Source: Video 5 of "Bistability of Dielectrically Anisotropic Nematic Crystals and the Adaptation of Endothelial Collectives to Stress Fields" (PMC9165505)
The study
The authors grow confluent monolayers of primary human umbilical vein endothelial cells (HUVECs) in a parallel-plate flow chamber, expose them to unidirectional laminar flow giving low (1.4 Pa) or high (8 Pa) wall shear stress (WSS), and measure cell shape, orientation, polarity and junctions. They compare the cells with a physical model of liquid crystals in an electric field.

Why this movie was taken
It belongs to the experiments in which a monolayer already exposed to one flow intensity is abruptly switched to the other. Here WSS is dropped from 8 to 1.4 Pa at about time 0. Top panel: transmitted-light view (looks like DIC; no fluorescent marker) with a clock in h:min, running from 00:00 to 11:25, probably about 5 min per distinct frame. The white arrow pointing right presumably marks flow direction. Scale bar 50 µm. Bottom panel: plot of WSS (Pa) against time (min), drawn as the movie advances. No inhibitor is mentioned for this movie.

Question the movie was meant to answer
How do the shape and orientation of the cells, and the monolayer as a whole, respond over time to a sudden change in flow intensity?

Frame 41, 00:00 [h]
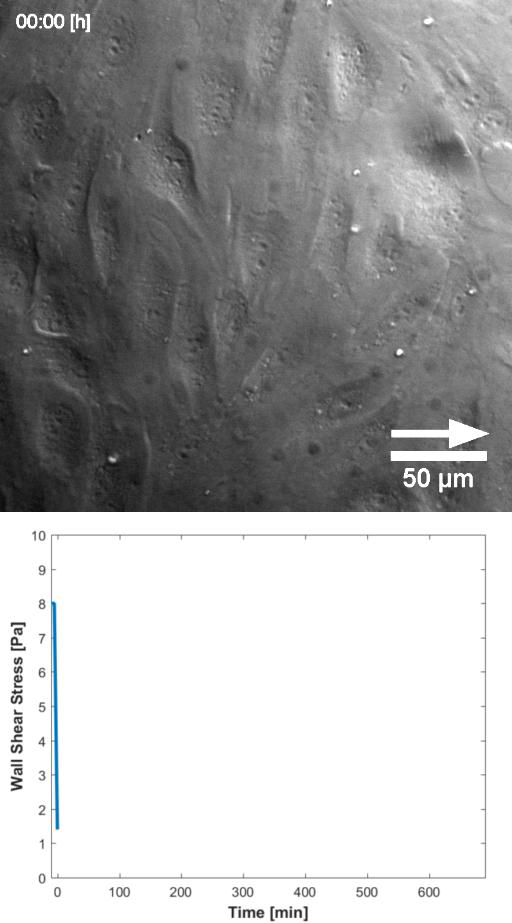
This is a confluent sheet of human umbilical vein endothelial cells, the lining that vessels present to blood. Each cell is held to its neighbours by VE-cadherin junctions and to the substrate by focal adhesions, with actin stress fibres spanning between them. In other work, endothelial cells sense shear through junctional complexes (PECAM-1, VE-cadherin, VEGF receptors), ion channels and the glycocalyx. These feed into Rho-family GTPases, which remodel actin and adhesions over hours, so cell shape records recent flow history.

Shear has just fallen from 8 to 1.4 Pa, too recently for much remodelling, so the monolayer should still carry its high-flow architecture. Many cells are spindle-shaped and lie across the flow, if the arrow gives its direction. Their tapered edges and thickened, granular nuclear regions run roughly perpendicular to it, and neighbours share that axis, as expected of a sheet with nematic-like order. The order is incomplete: toward the downstream side several cells lie obliquely, and some borders are too faint to trace. The sheet looks continuous, with no obvious gaps, though unlabelled optics cannot show junctional proteins or stress fibres.

The experiment asks whether this transverse order is actively maintained by high shear, and whether cells turn individually or together once it is removed.

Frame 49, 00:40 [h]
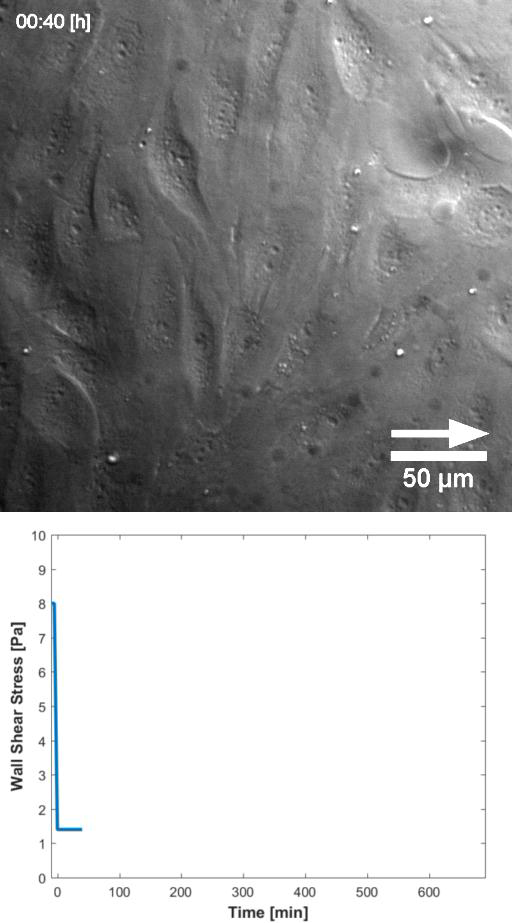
The monolayer keeps its high-flow order through the first 40 minutes at 1.4 Pa. Most traceable cells are still spindles lying across the flow, so the transverse axis does not collapse when the force drops. Stress fibres, adhesions and junctions probably preserve it, since rebuilding them takes longer.

The cells are nevertheless motile: several granular nuclear regions move downstream by roughly 5 µm against specks that stay put, without clearly turning. Cell edges remodel faster than cell axes. Near the thick, out-of-focus spot on the downstream side, a smooth curved margin appears by about 15 minutes and widens, and a smaller round outline emerges nearby around 35 minutes. These may be thin lamellae, perhaps Rac-driven, spreading over or between neighbours; a bleb or fluid-filled blister could look similar, especially the smaller one. An upstream cell also develops a sharper crescent-shaped downstream edge. These changes are local, so they do not yet show a sheet-wide response to lower shear.

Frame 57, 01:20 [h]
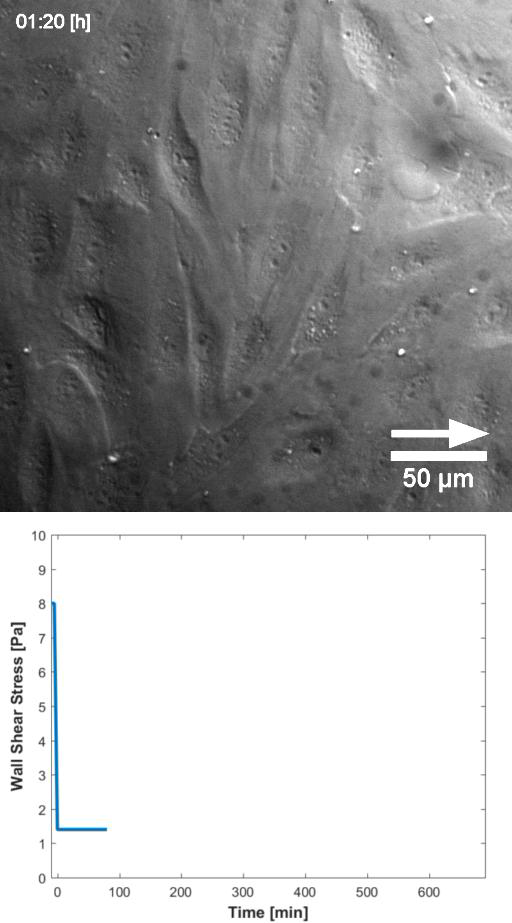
The monolayer is starting to reorganise locally, while its central cells keep the transverse axis. Those spindles still lie across the flow at 80 minutes, but on the downstream side one cell has lost its steep transverse edge by about 60 minutes. Its granular nuclear region has moved roughly 10 µm downstream past specks that stay put, and it now sits between oblique borders. Just above it, ruffle-like edges give way to a long margin running nearly along the flow. This suggests that borders are re-laid before whole cells turn, probably as Rac-driven protrusions extend downstream and older adhesions release. Because the cells there were already oblique, poorly ordered regions may yield first; ordinary neighbour exchange remains possible.

The large curved margin noted earlier persists to about 65 minutes, then shrinks to a small oval. It was therefore transient rather than steadily spreading, fitting either a retracting lamella or a deflating blister. Upstream, the crescent-shaped edge advances only a few micrometres downstream.

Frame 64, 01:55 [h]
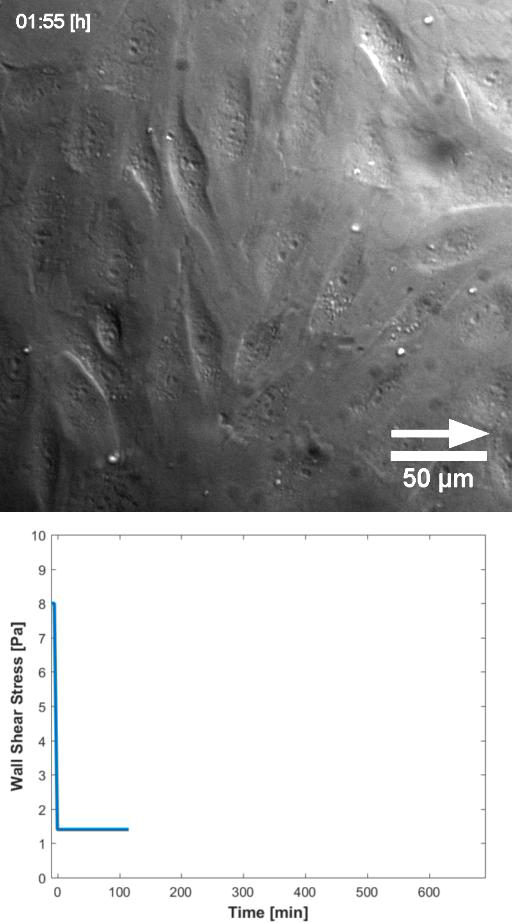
The monolayer keeps its transverse axis while some of its spindles withdraw their thin tips. In the centre, the granular cell bodies still lie across or oblique to the flow, and the best-formed spindle stays long. Below it, the long border running from the two central granular cells fades after about 85 minutes, leaving blunter ends by 100 minutes. Probably the old adhesions at these tips release and actomyosin pulls the tails in, so these few cells lose elongation without changing orientation. Short-lived ridges and ruffles appear beside the withdrawn tips, perhaps as neighbours re-lay their borders over the freed space; no gap is evident.

Downstream drift continues unevenly. Most granular regions shift by several micrometres, while the cell beneath the flow-wise margin moves roughly 20 µm and develops a sharp oblique edge. Upstream, the crescent advances about 5 µm.

The oval near the out-of-focus spot widens slightly until about 100 minutes, then disappears by 115. It therefore cycled rather than simply retracting, which leans toward a blister, though a pulsing lamella remains possible.

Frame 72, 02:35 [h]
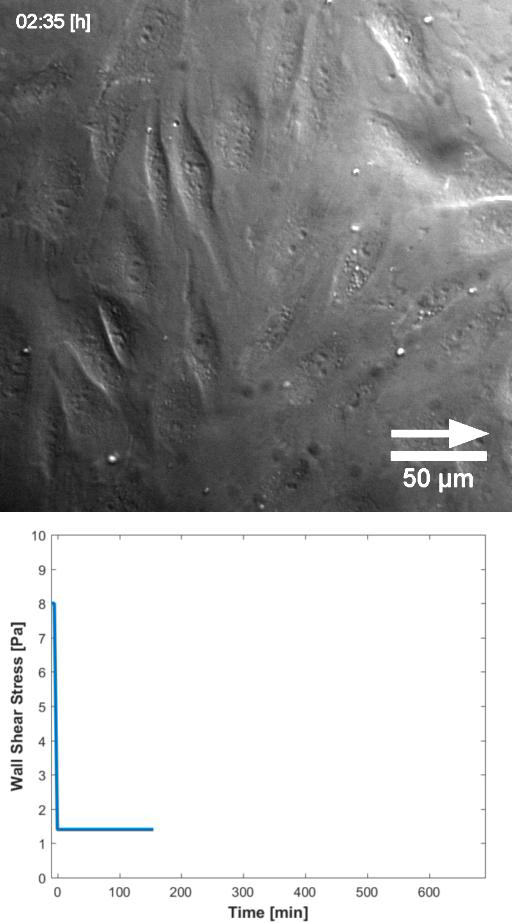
The monolayer is moving more than it is turning. Its obliquely lying downstream cells slide roughly along their own long axes, so migration and orientation stay coupled. The one packed with refractile vesicles advances steadily, about 10 µm downstream and 15 µm across the flow, and becomes narrower. Its upstream neighbour also slims. The cell beneath the flow-wise margin travels more directly downstream, its blunt rear following by roughly 20 µm. Probably Rac-driven protrusion at the front and RhoA-driven rear contraction work together while junctions pass along the moving cells; no gap opens behind them.

Upstream and central cells instead keep or sharpen their transverse shape. The cell beside the central spindle gains a long tapered border, and a formerly compact oval cell develops a sharp, steep ridge by about 140–155 minutes. The earlier crescent has broken into shorter oblique edges. Tip withdrawal thus remains local. Two oppositely tilted groups now meet near the centre, consistent with nematic domains but not proof of them.

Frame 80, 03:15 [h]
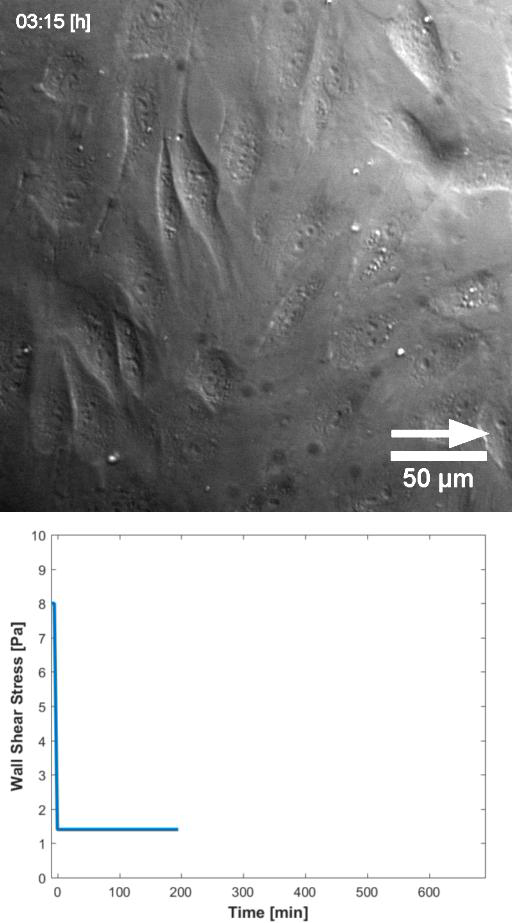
The monolayer is now moving mainly by repeated rear release, and some cells shorten as a result. On the downstream side, the granular cell nearest the flow-wise margin pulls in its thin oblique tail by about 190 minutes. It travels nearly 20 µm downstream and ends compact and blunt. A neighbour moves slightly farther, dragging a ruffled rear. Probably RhoA-driven contraction detaches old rear adhesions while the front keeps its grip, so losing elongation may be a by-product of migration. Next to them, a slender oblique cell still slides along its own axis and stays elongated.

The central spindle pair remains transverse after more than three hours and drifts only about 5–10 µm, so order is being lost cell by cell. From about 170 minutes, however, the pair parts from its downstream neighbour: a lens of almost textureless ground, roughly 15 µm wide, opens between their sharpened edges. It is either a very thin lamella or bare substrate where a junction has let go.

Below the pair, the tapered border I took as sharpening proves transient: it withdraws and leaves a rounded body. Farther upstream, another cell instead develops a long transverse border with a trailing tail. There is still no collective turn toward the flow.

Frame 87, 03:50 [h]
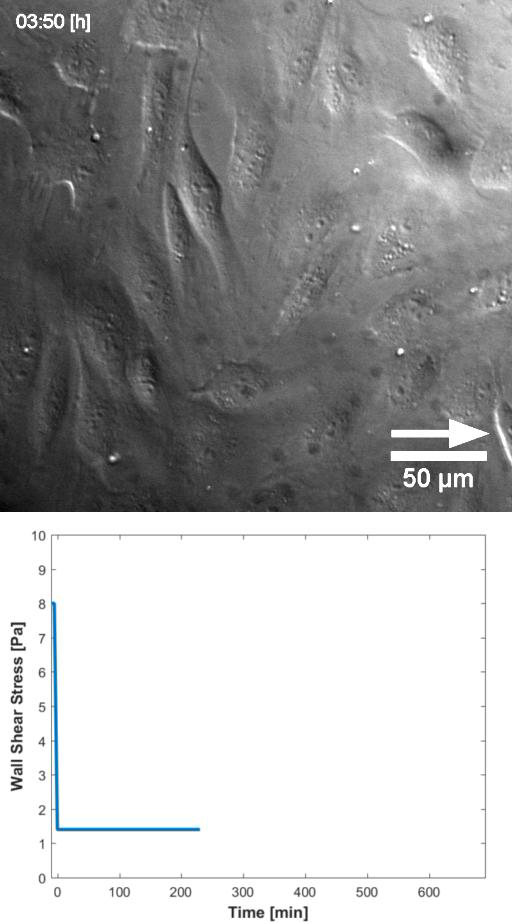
The monolayer now shows a way a transverse cell can lose its old axis and acquire one nearer the flow. The central cell that withdrew its tapered border and rounded up travels about 15 µm downstream. From about 220 minutes it trails a pointed rear upstream, so its body lies closer to the flow. Probably its front advances while rear adhesions still hold, stretching it along its path; this may yet be a temporary tail rather than stable reorientation.

Other cells support shortening during migration. The steep-ridged cell upstream of it becomes a small oval, and the long-bordered cell farther upstream loses its trailing tail. On the downstream side, the cell with the ruffled rear moves roughly 20 µm and its vesicle-rich neighbour about 8 µm, while the slender cell slides along its oblique axis.

The central spindle pair is no longer nearly static: one member slides about 12 µm along its transverse axis and the other about half as far, trailing a thin thread. The smooth lens on its downstream side persists. Sheet-wide turning is still absent.

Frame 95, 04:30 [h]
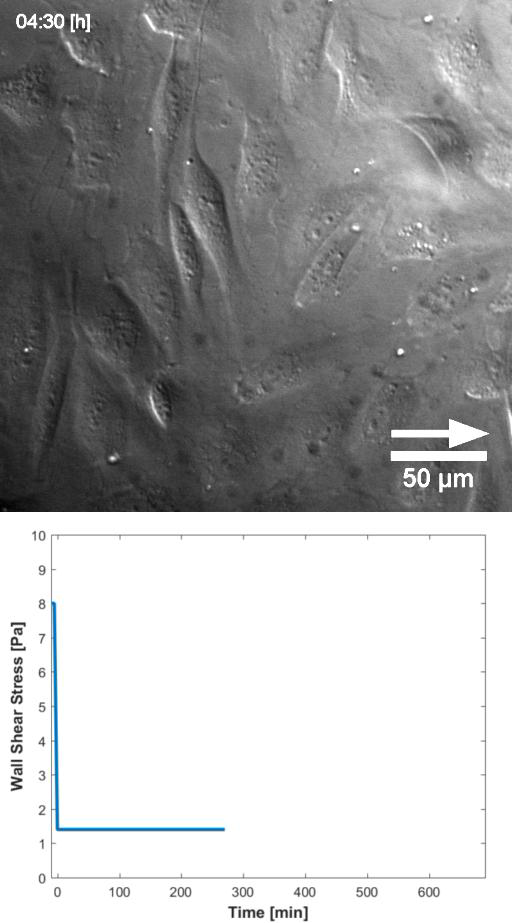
The monolayer retains at least one reoriented cell: the central cell that first stretched along its path now brings its rear forward without rounding up. Its tail tip advances roughly 20 µm and its granular body about 15 µm, yet the cell stays elongated at a shallow angle to the flow. Rear release can therefore preserve a new axis, so this looks less like the temporary tail I allowed for. Probably actin and adhesions have begun to rebuild along the new direction.

Most downstream cells keep advancing, including the vesicle-rich cell and its ruffle-backed neighbour, each by about 13–15 µm. The slender cell slides along its oblique axis and shows a sharper rear. One nearby cell, however, carries its nuclear region about 14 µm upstream while crossing the flow by about 18 µm. Passive drag alone cannot explain that; active crawling or pulling by neighbours probably contributes.

The central spindle pair remains transverse, as do several upstream spindles. The sheet is thus becoming mixed in orientation, without a shared turn.

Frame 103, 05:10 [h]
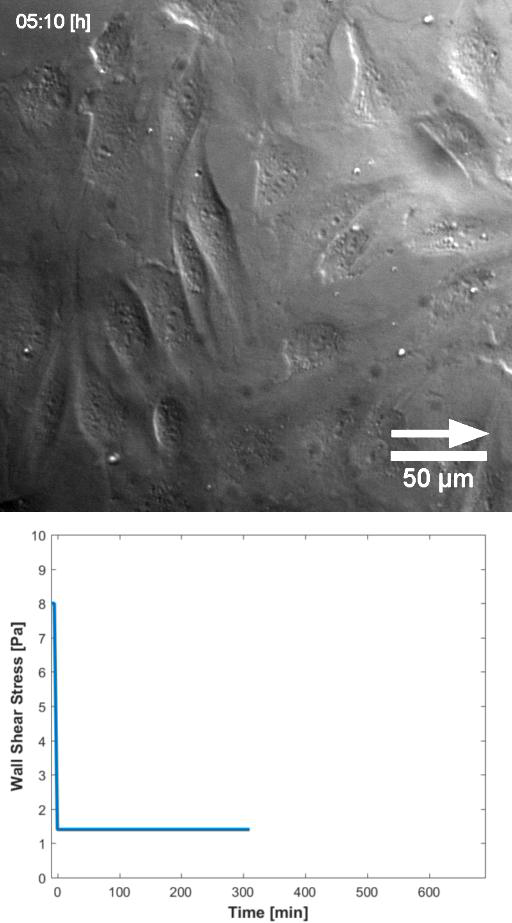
The monolayer is still trading elongation for migration, and the newly gained axis now looks unstable. The reoriented central cell advances about 20 µm downstream and drifts across the flow. From about 285 minutes its tapered tail gives way to a broad, ruffled rear, leaving a compact body. My earlier suggestion that rear release preserved its axis therefore held only briefly. Probably RhoA-driven contraction pulled in the rear faster than the front extended.

The slender oblique cell follows the same course: its tail slides roughly 15–20 µm along its axis, and its body ends shorter and wider. The vesicle-rich cell does the opposite, its vesicles spreading into a longer cluster beside a flow-wise lower border. It may be elongating along the flow, although vesicles could simply be redistributing inside it.

The central spindle pair stays transverse, with long tapered lower ends, while a neighbour just downstream gains a sharp, steep rear as it moves about 10 µm. Orientation is thus still changing cell by cell.

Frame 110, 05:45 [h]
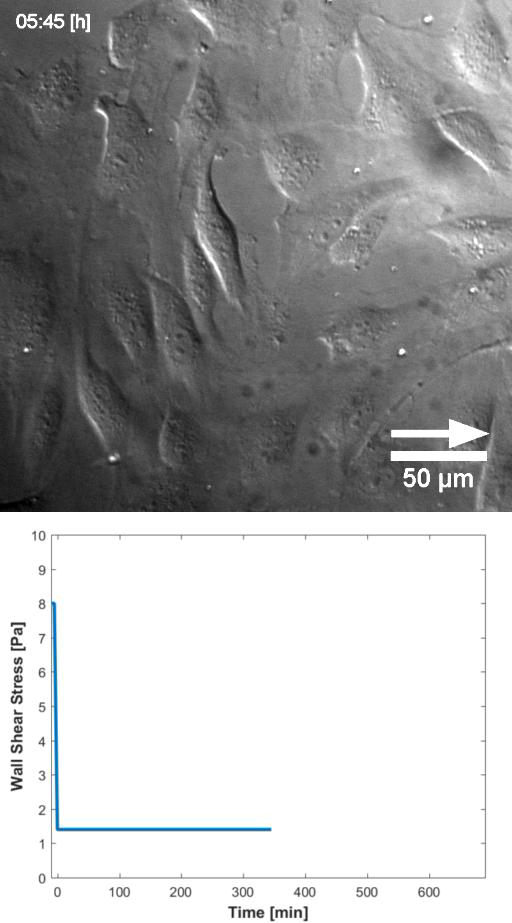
The monolayer's transverse core is now starting to shorten: one member of the central spindle pair, the most persistent remnant of high-flow order, draws in its long lower taper. By 345 minutes it is a shorter, sharply edged body, still across the flow. Probably old adhesions at its tip release and cortical tension pulls the tail in, so elongation again falls before the axis turns.

Just downstream, the neighbour with the steep rear tilts that edge oblique by about 330 minutes, while its body moves only about 5–10 µm. The rear seems to release unevenly along its length. As it pulls away, the smooth lens first seen near 170 minutes spreads into a broad, almost textureless area between the two cells. With crisp cell edges on both sides and no organelles, it could be bare substrate or an extremely thin lamella; unlabelled optics cannot decide. Loss of this neighbour contact may help free the spindle to shorten.

The ruffle-backed central cell continues about 20 µm downstream, and the slender cell slides roughly 5–10 µm along its oblique axis. Several upstream cells instead keep or sharpen steep rears, so shortening is spreading but reorientation remains uncoordinated.

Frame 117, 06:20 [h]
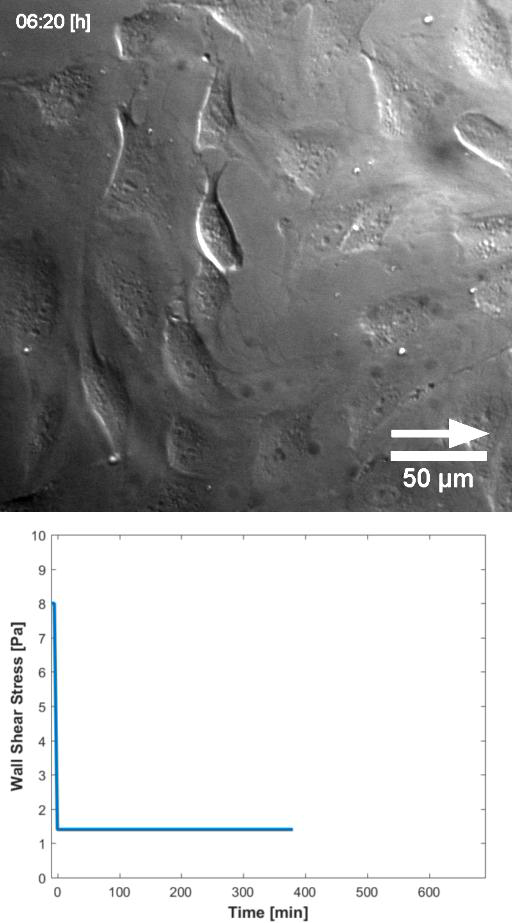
The monolayer's transverse core is now losing length quickly: the central spindle detaches its lower end and shortens from roughly 75 to 50 µm while keeping its axis. A granular foot first spreads downstream from that tip until about 360 minutes, then is pulled in by 370, leaving a blunt end. Probably new protrusions lost their grip and RhoA-driven contraction drew them back. The upper end remains tethered by a narrow stalk, so adhesion is released one pole at a time.

The neighbour just below and upstream extends a smooth, curved margin downstream over the vacated ground, most likely a Rac-driven lamella. This supports neighbours keeping the sheet covered. Another neighbour, farther below, withdraws its upper tip about 20 µm.

Downstream, the steep-rear cell moves about 10 µm as its sharp edge fades. Farther upstream, a hooked rear instead straightens into a longer transverse edge. Elongation is therefore falling in several central cells, still without a common turn toward flow.

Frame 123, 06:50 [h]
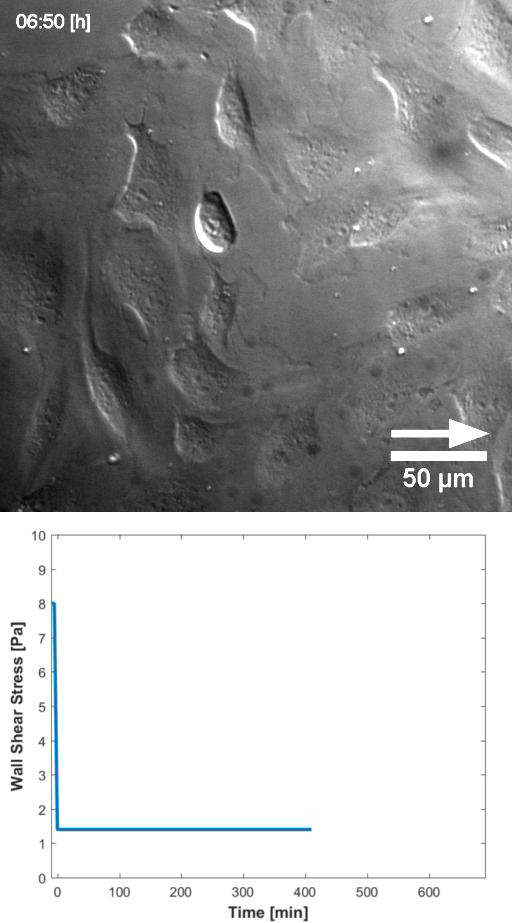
One member of the monolayer's central spindle pair is now rounding up rather than turning. It loses its forked upper tether, thinned to a stub by about 395 minutes and gone by 410, and shrinks from nearly 50 to about 33 µm. It barely moves downstream, while neighbouring rears advance roughly 5–10 µm, so this differs from the earlier migratory rear release. Its steeper optical relief suggests a taller, thicker body. Probably its adhesions disassemble while cortical actomyosin tightens; rounding for mitosis is a real possibility, and early detachment or death another. No chromosomes or blebbing settle it yet.

Its original partner, which has slid along the shared axis to lie just below, does the opposite: it pulls free, stays spread and transverse, and from about 395 minutes sends a thin scalloped margin downstream. Above, the long-bordered spindle that arrived from upstream withdraws its lower foot, leaving smooth ground between it and the rounding cell that may be thin lamella or bare substrate.

Elsewhere, one upstream cell loses its long lower tail, while another keeps a steep transverse rear, now trailing short retraction threads. Across the field, cell edges begin to lose their net transverse bias, the first sheet-scale shift so far, though without a synchronous turn.

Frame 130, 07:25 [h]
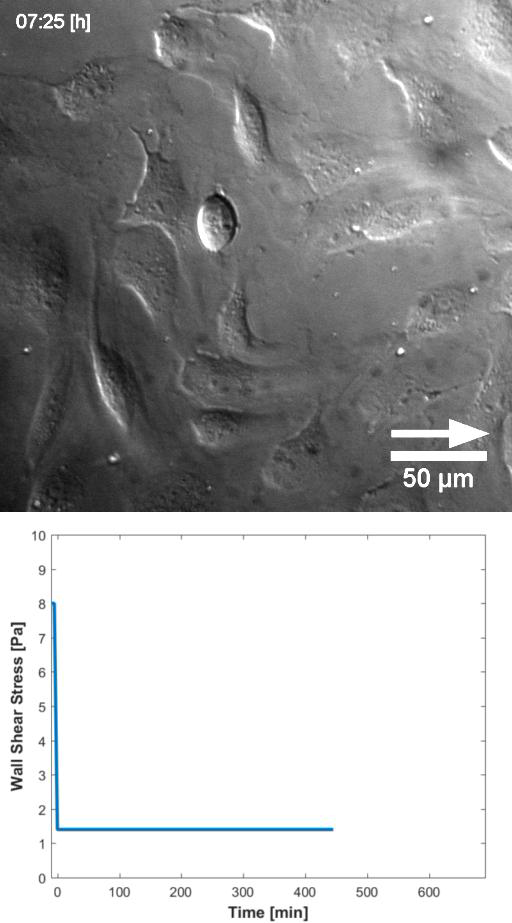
The monolayer is now doing two things: one former spindle stays rounded, while cells below and downstream of it elongate along the flow. The rounded cell holds its place as a smooth, high-relief oval about 34 µm long, while neighbours drift past. Its vesicle texture gives way to faint bands across the middle from about 430 minutes. Together with its stable outline, this leans toward mitosis, in which cortical tension rounds the cell and chromosomes line up. However, the bands are not clearly a chromosome plate, and small surface blebs from 440 minutes keep early death possible.

Below, two compact cells lengthen downstream, and their granules and borders spread into parallel, flow-wise bodies. On the downstream side, the formerly slender oblique cell, which had shortened into a compact body, re-extends into a lens lying close to the flow by about 430–445 minutes. So shortening can be followed by growth along a new axis, with protrusion probably leading rear release. Several cells share the change, the first hint of local coordination, although it could be transient.

The spindle above slides obliquely, about 10 µm downstream, still transverse, as are two upstream spindles.

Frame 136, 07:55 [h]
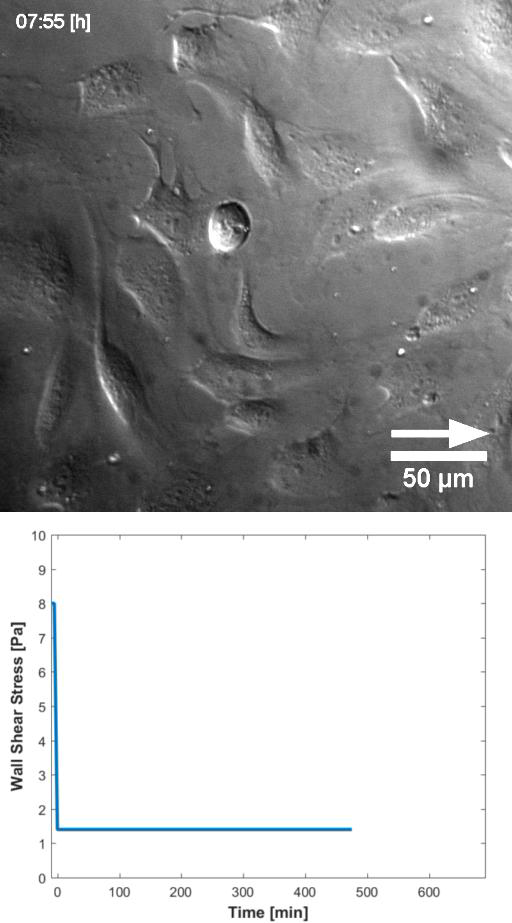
The monolayer keeps its local flow-wise pair while both cells bring their rears forward. The lower granular body travels nearly 20 µm downstream and becomes somewhat more compact. The upper body moves less, and its blunt upstream end becomes an oblique rear held by a thin tether. Their parallel borders persist, so this axis is surviving rear release so far, perhaps because neighbouring cells constrain each other. Just above them, the rounded cell's original partner advances about 8 µm and sharpens into an L shape: its upper taper stays transverse while its lower foot extends along the flow. Probably its protrusion has turned before its older adhesions have released. Two neighbours that shared one transverse axis have thus taken different courses, one rounding up and one turning.

The rounded cell becomes nearly circular and shifts about 5 µm downstream, staying attached. Its faint bands give way to irregular granularity without a cleavage furrow. This weakens my reading of aligned chromosomes; mitosis remains possible, but so does early death.

The spindle above the rounded cell tilts further oblique while sliding downstream, whereas the steep upstream spindle stays transverse.

